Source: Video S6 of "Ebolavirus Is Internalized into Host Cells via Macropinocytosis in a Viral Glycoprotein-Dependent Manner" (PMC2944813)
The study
The authors label virus particles with a fluorescent lipid dye, add them to living Vero cells (African green monkey kidney epithelial cells), and film them by confocal microscopy alongside markers of different uptake routes.

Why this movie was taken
Influenza virus (A/PR/8/34) serves as a comparison virus for the Ebolavirus particles. The virions carry DiI, a dye that inserts into the viral envelope (red). The cells express eGFP-SNX5 (green); sorting nexin 5 is a protein of newly formed macropinosomes, large fluid-filled endosomes. Virions were adsorbed to the cells for 30 min on ice, then the cells were warmed to 37°C and filmed for 15 min, one image every 20 s (45 frames). Single panel; no inhibitor is mentioned. No clock or scale bar is visible in the frames supplied, and the exact time of the first frame after warming is not stated. The grey strip at the left edge is not explained.

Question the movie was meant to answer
What is the spatial relation between the red influenza particles and the green SNX5 signal over time after warming?

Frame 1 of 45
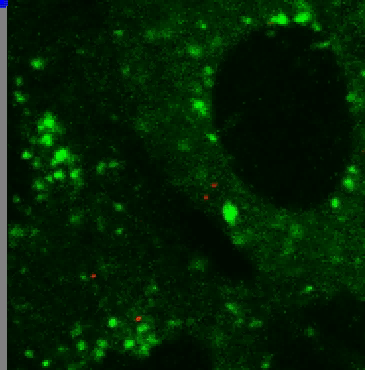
These Vero cells are continuously sorting material they have taken up, and the experiment asks whether influenza virions enter the SNX5-bearing part of that system. SNX5 is known to bind phosphoinositides and to sit on early endosomes, young macropinosomes and the tubules that leave them; raising SNX5 levels by itself increases macropinocytosis in HEK293 cells (PMC2576169). Influenza haemagglutinin binds sialic acid on the cell surface. In other work the virus enters mainly through clathrin-coated pits, with a macropinocytosis-like route opening in the presence of serum (PMC3068995), and fuses once endosomes acidify. Cold allows binding but blocks uptake, so warming should release the virions into whichever route they use.

At this first time point the SNX5 compartment is already populated: bright endosomes line the rim of a large nucleus, which excludes the marker, and form a dense outer cluster. SNX5 endosomes alone therefore don't indicate virus-induced macropinocytosis. The cytosolic marker drops abruptly along a dark gap beside the nucleus, so the outer cluster probably belongs to a dimmer neighbouring cell, and dark ovals at the lower side are probably other nuclei. The few DiI-labelled virions are small and discrete, and most lie apart from strong SNX5 signal: two lie close to the nucleus, one beside a faint endosome across the gap, and one at the edge of a lower endosome cluster. A faint DiI trace touches a bright perinuclear endosome. One optical plane cannot show whether these virions are surface-bound or already inside.

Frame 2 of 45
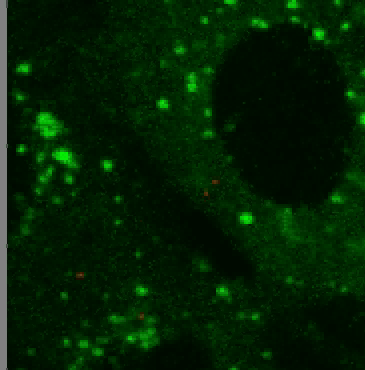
The SNX5 endosomes are being actively transported and remodelled, while most virions have not joined them. Within 20 s, many perinuclear endosomes change position. The large one near the virion pair shifts along the border of the nucleus, if it is the same endosome, while the outer clusters hold their place but rearrange internally. This probably reflects motor-driven runs along microtubules combined with tethering or fusion, although endosomes leaving the optical plane would look similar at this sampling rate.

The two virions near the nucleus keep their spacing and shift only as much as the nuclear edge does, so they are essentially stationary in the cell and remain free of bright SNX5 signal. That fits surface-bound particles or ones held in SNX5-poor vesicles. The outer virion moves farther, with at most faint SNX5 signal beside it, so it may already be carried in a vesicle, though surface diffusion remains possible. The fourth virion stays beside its endosome cluster, showing proximity but not clear entry into an SNX5 compartment.

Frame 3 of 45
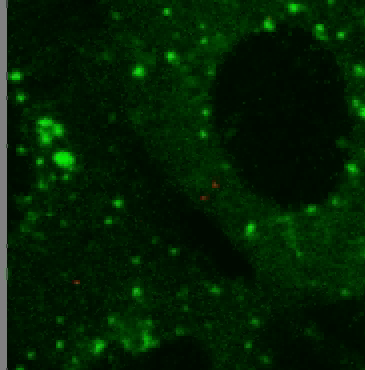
The SNX5 compartment keeps remodelling faster than the virions move. In the outer cluster, one compact endosome mass now resolves into three lobes around a dimmer centre, while its elongated neighbour becomes rounder. The lobes could be separate tethered endosomes or SNX5 domains on one vacuole; this resolution cannot distinguish them. Several isolated endosomes vanish from their former positions and others appear, consistent with transport, movement out of the optical plane or SNX5 exchange with cytosol.

The virion pair near the nucleus stays together with only a small shift and gains no SNX5 signal. The outer virion takes another step but turns, roughly at right angles to its last one, now without obvious SNX5 beside it, so its earlier proximity was probably incidental. A turning path fits diffusion on the surface at least as well as a straight motor run. The virion beside the lower cluster is no longer visible. It may have left the focal plane; its loss does not demonstrate uptake or fusion. A faint DiI trace touches an endosome above the nucleus, the only possible overlap here, but one frame cannot establish shared transport.

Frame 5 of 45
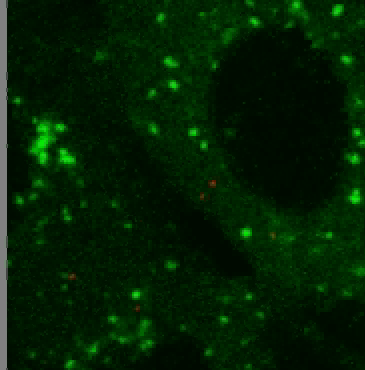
The SNX5 endosomes in the outer cytoplasm are reorganising, while the virions still behave independently of them. The three-lobed mass first breaks up among several smaller endosomes, which then gather into an elongated chain, and its large rounded neighbour shrinks to an irregular two-lobed body. This could be tethering, fusion and membrane removal through SNX5 tubules, or endosomes rotating through the optical plane.

Two virions come into view: one at the lower cluster, the other below the nucleus. Over the next 20 s the first leaves the cluster toward a lone endosome and the second moves sideways, both farther than the nearly stationary pair, so they are probably carried in vesicles with little SNX5. If the lower one is the virion lost earlier, it had left focus and not fused. The DiI trace above the nucleus sits beside an endosome pair, then disappears, so that contact gives no evidence of sustained co-transport. The outer virion creeps on, now next to a faint endosome.

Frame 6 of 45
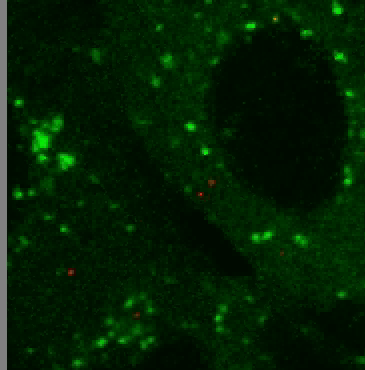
SNX5 endosomes continue to move past the virions without capturing them. Below the nucleus, two closely apposed endosomes now lie where the mobile virion was, while that virion has moved away from the nucleus into cytoplasm with little SNX5. Its displacement is much larger than the near-stationary pair's and differs from the endosomes', so it is probably in a separate vesicle, although surface movement is not excluded. The endosome pair could come from division of the earlier single endosome or from the arrival of a second.

At the lower cluster, the virion drifts back among rearranging small endosomes, which surround it without clearly overlapping it; its earlier departure was not sustained. A DiI particle reappears above the nucleus with mixed DiI and SNX5 signal, the best candidate for overlap so far. It might be a virion in a weakly SNX5-coated endosome, but co-movement is needed to distinguish that from chance superposition.

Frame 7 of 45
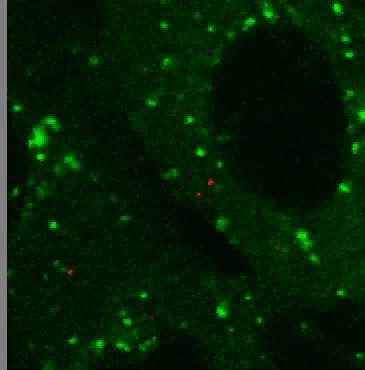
SNX5 endosomes keep moving and regrouping around virions that stay largely separate from them. Below the nucleus, one apposed pair leaves its position, the neighbouring pair becomes a chain of three, and a rounder, more diffuse endosome appears at the cell margin. One member of the lost pair may have joined the chain, but at 20 s sampling this could equally be new arrivals or exit from the plane. Nearby, the virion that had been mobile moves only slightly, back toward the nucleus, and a faint endosome now sits beside it.

Above the nucleus, a bright endosome now occupies the region next to the mixed-signal particle, leaving only a faint DiI trace at the endosome's edge. That is contact without demonstrated co-transport, so the overlap candidate remains unconfirmed. The virion pair and the outer virion barely move despite faint SNX5 structures alongside, whereas the dim lower-cluster virion shifts outward again, probably back-and-forth motion in a separate vesicle or on the surface.

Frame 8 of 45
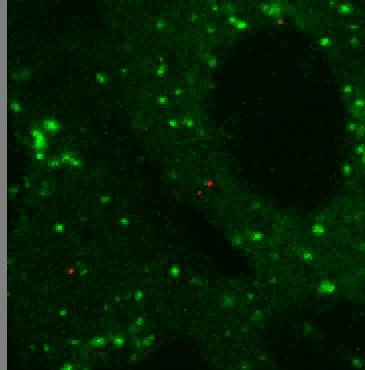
The SNX5 endosomes below the nucleus disperse within one 20 s interval, and virions still do not travel with them. The chain of three gives way to separate endosomes, with a large bright one farther from the nucleus and another nearer the cell margin. This suggests that the chain was a transient contact or chance alignment, although the endosomes cannot be matched one to one.

The outer virion gives the clearest evidence of independence. It stays in place while the faint SNX5 structures on one side disappear and similar ones appear on the other, so endosomes probably pass it without capturing it. Above the nucleus, the DiI particle is now distinct and lies just off the endosome at the nuclear rim, which weakens the case for overlap. The virion pair barely moves, with a speck of SNX5 signal touching one member. The dim virion below the nucleus is lost and the lower-cluster one nearly so, probably by leaving focus; fusion cannot be inferred.

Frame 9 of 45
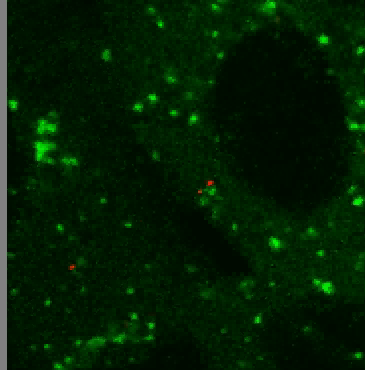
SNX5 endosomes now reach the near-stationary virion pair, but the virions remain outside them. Several small endosomes, one next to the brighter virion and others between the pair and the dark gap in the SNX5 signal, appear where there was almost no punctate signal 20 s ago. They probably arrived by transport or came into focus; SNX5 recruitment onto an existing membrane is also possible. Both virions hold their position and spacing, and the signals are adjacent without clearly merging, so this is the closest approach for this pair but not yet evidence of entry into a shared compartment.

The outer virion shifts slightly, with a faint endosome still on the same side; only continued joint movement would show a link. Above the nucleus, the DiI particle dims to a weak mixed signal below the rim endosome, leaving overlap unresolved. In the outer cluster, the elongated endosome mass regroups into two irregular clumps, so remodelling continues away from any visible virion.

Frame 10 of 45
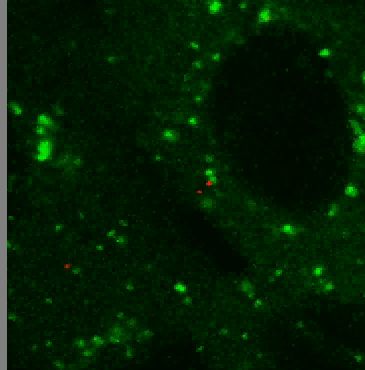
SNX5 endosomes shift around the near-stationary virion pair, and one now touches its brighter member, but capture is still not shown. The endosomes that lay on the side away from the nucleus 20 s ago are rearranged. Two adjoining ones now sit on the opposite side, one abutting the virion, while a diffuse endosome remains near the dark gap. Because the pair barely moves as the contact changes sides, endosomes are probably passing it, as with the outer virion, although brief docking is possible.

Above the nucleus, the bright endosome moves toward the rim and the weak DiI signal now lies over its edge. This revives the best overlap candidate, but the two converged from different positions and did not travel together, so shared transport needs later frames. The outer virion and its faint neighbour both shift outward, but their relative orientation changes, so any link is weak. At the lower cluster, the elongated endosomes separate into smaller ones and the dim virion is lost, probably from focus.

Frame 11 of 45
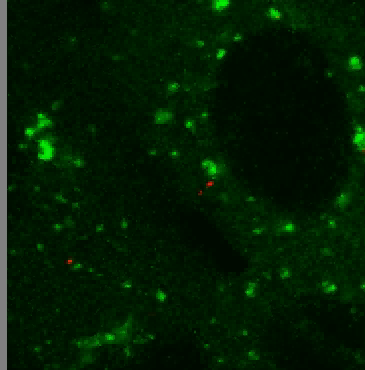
An SNX5 endosome now appears to carry DiI signal with it for the first time. Above the nucleus, the bright endosome shifts along the nuclear rim and the faint DiI trace stays on the same edge, while the virion pair hardly moves, so whole-cell drift does not explain it. One shared step favours a virion in or docked to this compartment, but more are needed. A weaker DiI trace also lies at the edge of an endosome mass on the far side of the nucleus.

The endosomes that touched the pair's brighter virion draw together into a larger curved body and leave a gap, so that contact was transient. The outer virion and its faint neighbour move roughly in parallel, making a link more plausible than before, though their signals remain separate.

At the lower cluster, a broad, angular SNX5 structure with a pointed extension replaces small endosomes. It could be a ruffle, tubulating endosomes or a vacuole cut obliquely; no clear virion is associated with it.

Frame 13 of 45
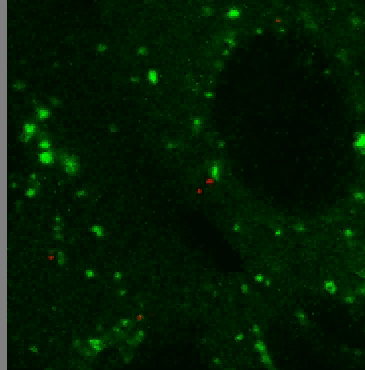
The SNX5 endosome above the nucleus parts from its virion, so the best candidate for shared transport does not hold up. The DiI particle first slips just beyond the endosome's edge, then stands alone near the nuclear rim with no SNX5 signal around it. Brief contact with a passing endosome fits best, although SNX5 leaving a shared membrane would look similar. The trace on the far side of the nucleus is also lost.

The outer virion now gives the stronger case for linkage. It creeps outward over both intervals, and a faint endosome follows at similar spacing, though their signals stay separate. A tether or a shared microtubule track could explain this. The near-stationary pair's brighter virion is again abutted by a now narrower endosome.

At the lower cluster, the angular structure resolves into small endosomes, arguing against a lasting single vacuole, and a dim virion reappears at its edge. The clumps of the outer cluster similarly pass through a chain into separate rounded endosomes.

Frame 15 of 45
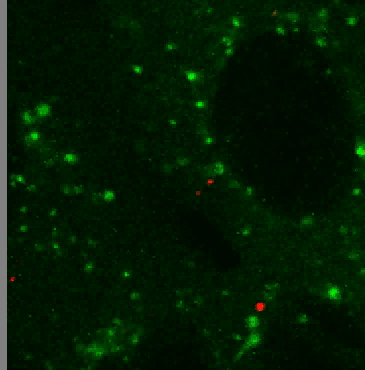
The outer virion breaks away from the faint endosome that had followed it, so the link I favoured earlier does not hold. In one 20 s interval it runs about a quarter of the nuclear width farther from the nucleus, to the edge of the imaged field, while the SNX5 structure stays behind; it then continues in another direction. That burst suggests motor-driven transport in an SNX5-poor vesicle, although surface movement or replacement by another particle remains possible.

A much larger, brighter DiI particle suddenly appears below the nucleus beside a row of SNX5 endosomes, one with a tapered extension that may be a tubule. It is probably an aggregate, or several virions in one vesicle, newly arrived or in focus; it lies between endosomes without clear overlap.

An SNX5 endosome apparently runs inward to near the nuclear rim, fast then slower, as expected of dynein transport, carrying no visible virion. The near-stationary pair holds its place as its neighbouring endosome draws back, again favouring transient contact.

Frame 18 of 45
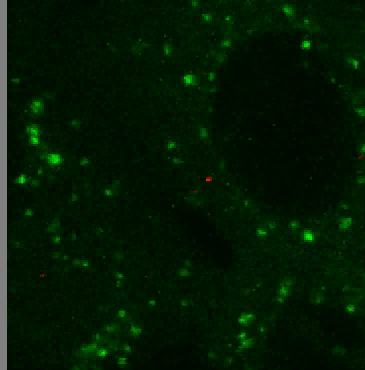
SNX5 endosomes briefly meet virions here, but again none keeps one. An endosome beside the near-stationary pair shifts until it partly overlaps the brighter virion, the pair's closest contact yet. Within 20 s that SNX5 signal is gone while the virion stays put, so a passing endosome or brief docking fits better than capture; SNX5 release from a shared membrane is not excluded. The dimmer partner fades to a trace.

The large DiI particle creeps only slightly for 40 s while endosomes regroup around it without overlapping, then vanishes within one interval. It most likely left the focal plane or detached from the surface; fusion is a weak explanation, as no spreading DiI is visible. The nearby tapered SNX5 extension also disappears, consistent with a short-lived tubule.

The outer virion passes the edge of the imaged field, so its loss says nothing about its fate; a dim particle then appears farther inward and could be the same one or another. On the far side of the nucleus, a faint DiI trace persists beside SNX5 endosomes, a new overlap candidate.

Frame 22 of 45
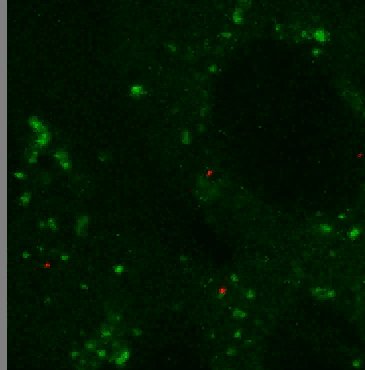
SNX5 endosomes keep moving independently of the virions. One bright endosome leaves the nuclear rim and runs outward, fastest over a single 20 s interval and then nearly stopping, carrying no visible virion. This probably reflects kinesin-driven transport followed by pausing or tethering. In the outer cluster, separate endosomes gather into a continuous chain within 40 s, then split into a curved body and a smaller elongated one, so close association again need not mean complete fusion.

The far-side virion hardly moves while the SNX5 endosomes beside it disappear, which weakens that overlap candidate. The pair's brighter virion also stays put as endosomes touch it and disperse, leaving a diffuse SNX5 patch alongside.

A bright DiI particle now appears below the nucleus with an SNX5 endosome against its edge, a new candidate. If it is the large particle lost earlier, that loss was a focus change; joint movement would be needed to show a shared compartment.

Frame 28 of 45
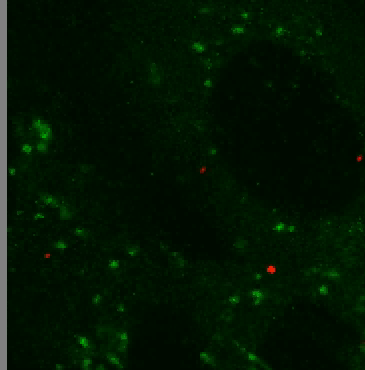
The large DiI particle is now transported back and forth without a lasting SNX5 partner, so the candidate raised in the last note is not supported. It first shifts slightly and separates from the endosome at its edge, then runs roughly parallel to the lower side of the nucleus over two 20 s intervals, pauses for about 40 s, and reverses in one interval to near its mid-run position. Stationary virions nearby exclude drift. This probably reflects opposing kinesin and dynein activity on a vesicle with little SNX5, though surface movement remains possible. A small endosome beside it mid-run and a diffuse SNX5 patch touching it during the pause are both left behind, which suggests passing contacts.

The SNX5 patch beside the brighter near-stationary virion is also lost, apparently moving along the nuclear rim as a compact body and then a chain, while the virion barely moves. The outer virion makes a short excursion away from the nucleus and returns. Near the lower cell region, straight SNX5 structures persist for about 40 s, possibly recycling tubules or aligned endosomes, with no visible virion.

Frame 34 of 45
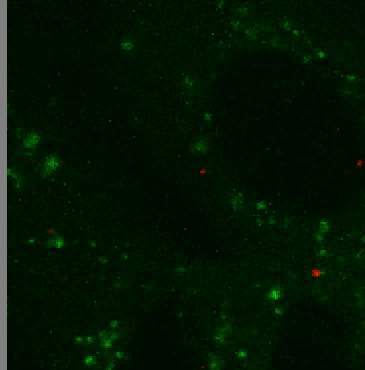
The large DiI particle again shuttles through the cytoplasm without a lasting SNX5 partner. It creeps along the lower side of the nucleus with growing steps for 60 s, then reverses, covers a much longer distance over two 20 s intervals and nearly stops. This is probably a motor-driven vesicle switching direction, although surface movement remains possible. Its dimming during reversal and later recovery suggest a focus change and argue against fusion. A diffuse SNX5 patch touches it at the turning point but does not make the return run with it; after it stops, a small SNX5 spot lies at its edge. Both contacts come at slow points, as expected if pausing brings the two compartments together.

An SNX5 endosome apparently moves down the nuclear rim over successive frames until it abuts the near-stationary virion, then draws back and leaves the virion in place. This strengthens the case for transient contact, or brief docking, over capture.

The outer virion creeps outward while dimming, then a faint particle, probably the same one, jumps inward beside an SNX5 endosome already there. It is a new candidate, but only joint movement would show entry. The straight SNX5 structures are gone, consistent with short-lived tubules.

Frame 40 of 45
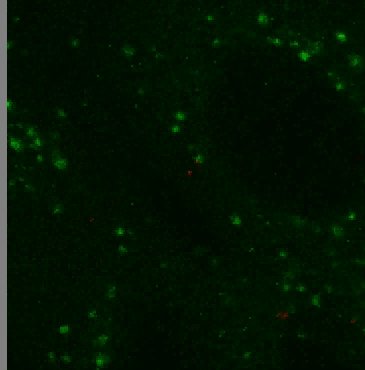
The large DiI particle makes its longest overlap with SNX5 so far, but the two then part. As it takes one longer step away from the nucleus, the SNX5 spot at its edge gives way to mixed signal over the particle itself; after a short second step it lies partly over a bright endosome. One shared step fits docking or a shared compartment, though a different endosome may be involved each time. Twenty seconds later the DiI is gone while an elongated SNX5 endosome stays in place and in focus, so a focal change alone cannot explain the loss unless the particle had left that endosome. After another 40 s or so, a dimmer, broader DiI patch appears farther out and holds its place. It could be the same particle out of focus; envelope dye spreading after fusion would also broaden it, but identity was lost during the gap.

A small focal shift is likely, because the far-side virion vanishes as others appear together, including an outer one that moves without SNX5 beside it. The near-stationary virion dims, then two particles reappear there, and an SNX5 endosome now partly overlaps one, a new candidate. The outer candidate fails: its DiI is lost while the endosome beside it persists.

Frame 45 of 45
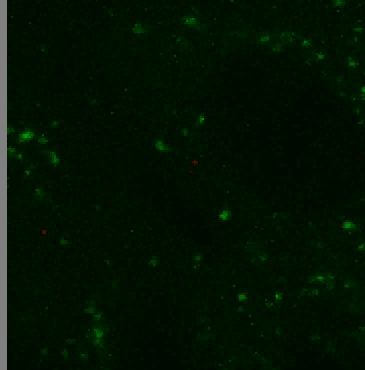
The cells end the movie still carrying virions apart from their SNX5 endosomes. The outer virion first jitters, then runs away from the nucleus over two fast 20 s intervals, each about a quarter of the nuclear width, and reverses inward in the last, with no SNX5 partner. This back-and-forth along nearly one line fits a vesicle switching between kinesin and dynein, though surface movement is not excluded. The endosome overlapping the near-stationary pair is gone within 20 s and the virions stay put, so that candidate fails too.

The broad DiI patch sharpens into a compact, bright particle, then moves outward, dims and is lost. Its earlier blur was therefore probably defocus, and the dye spreading I allowed for is now unlikely. A faint DiI speck finally touches an endosome below the nucleus, too late to follow.

Over the whole movie, contacts are brief and co-transport is never sustained. Any virions that did enter were therefore probably in SNX5-poor vesicles, perhaps clathrin-derived as known from other work, but neither internalisation nor route is shown here. SNX5 signal has also faded steadily, so a weakly coated endosome could be missed this late.

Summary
Vero cells sort internalised material through SNX5-bearing endosomes, which are transported and remodelled. Influenza virions bind surface sialic acid (known from other work) and enter by endocytosis after warming. Times count from the first frame, not from warming.

SNX5 endosomes already lined the nucleus and filled an outer cluster, probably in a neighbouring cell, at 0 min, so their presence does not indicate virus-induced uptake. They regrouped within 20–40 s intervals throughout. The few virions behaved differently: a pair near the nucleus barely moved at each step, one on its far side stayed nearly still from about 5 to 12 min, and others made occasional fast runs. One endosome appeared to carry DiI at 3:20, but they had separated by 4:00. The outer virion left its neighbouring endosome by 4:20. A large DiI particle appeared at 4:40 and was lost by 5:40. A similar one, shuttling between about 7 and 11 min, touched several SNX5 structures, overlapped SNX5 signal at 11:20–11:40, and had parted from the endosome by 12:00. Endosomal and cytosolic SNX5 signals faded steadily, bright endosomes to under a third, while the nuclear baseline hardly changed. Bleaching is the likely main cause, so late loss of contact is weaker evidence.

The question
Influenza particles stay mostly separate from SNX5 endosomes, with brief contacts but no sustained co-transport. Frame 1 shows the separation. Frame 6 shows mixed signal above the nucleus, and frames 10–11 the clearest joint step, lost by frame 13. Frames 22–28 show the large particle leaving its adjacent endosome, frames 34–37 its longest overlap and its loss while the endosome stays, and frame 45 virions still apart, with one late contact that could not be followed. In the study's matching Ebolavirus movie, several DiI particles gain SNX5 signal and keep it for minutes, some while moving, so this kind of recording can reveal lasting association.

The movie answers the spatial question fairly clearly for these few particles, but only partly overall. It covers one optical plane at 20 s intervals, and particles were often lost. Weakly labelled or very brief SNX5 stages could be missed. Internalisation, entry route and fusion are not shown.

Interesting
1. The virion pair stays together near the nucleus, with only slow displacement, while endosomes repeatedly touch and leave. It could be surface-bound or held in a tethered, SNX5-poor vesicle. I am confident of the limited motion, but not of the location. Acid stripping or a membrane-impermeant quencher, with z-stacks, would distinguish these.

2. The large DiI particle, and later the outer virion, run and reverse. Both may ride vesicles switching between kinesin and dynein; confidence is moderate, because identity was sometimes lost and bound influenza virions can also move laterally on the cell surface (PMC12478160). Faster 3D imaging with labelled microtubules, Rab5 and Rab7, plus nocodazole or dynein inhibition, would test this.

3. The outer SNX5 cluster persists while its members join and separate, and straight SNX5 structures appear briefly. This could reflect a tethering site with short-lived recycling tubules, or the perinuclear sorting region of a neighbouring cell. I am fairly sure of the persistence, but unsure of the tubules. Fluid-phase dextran and a membrane marker with super-resolution imaging, with and without virus, would reveal cell borders, membrane continuity and any effect of infection.

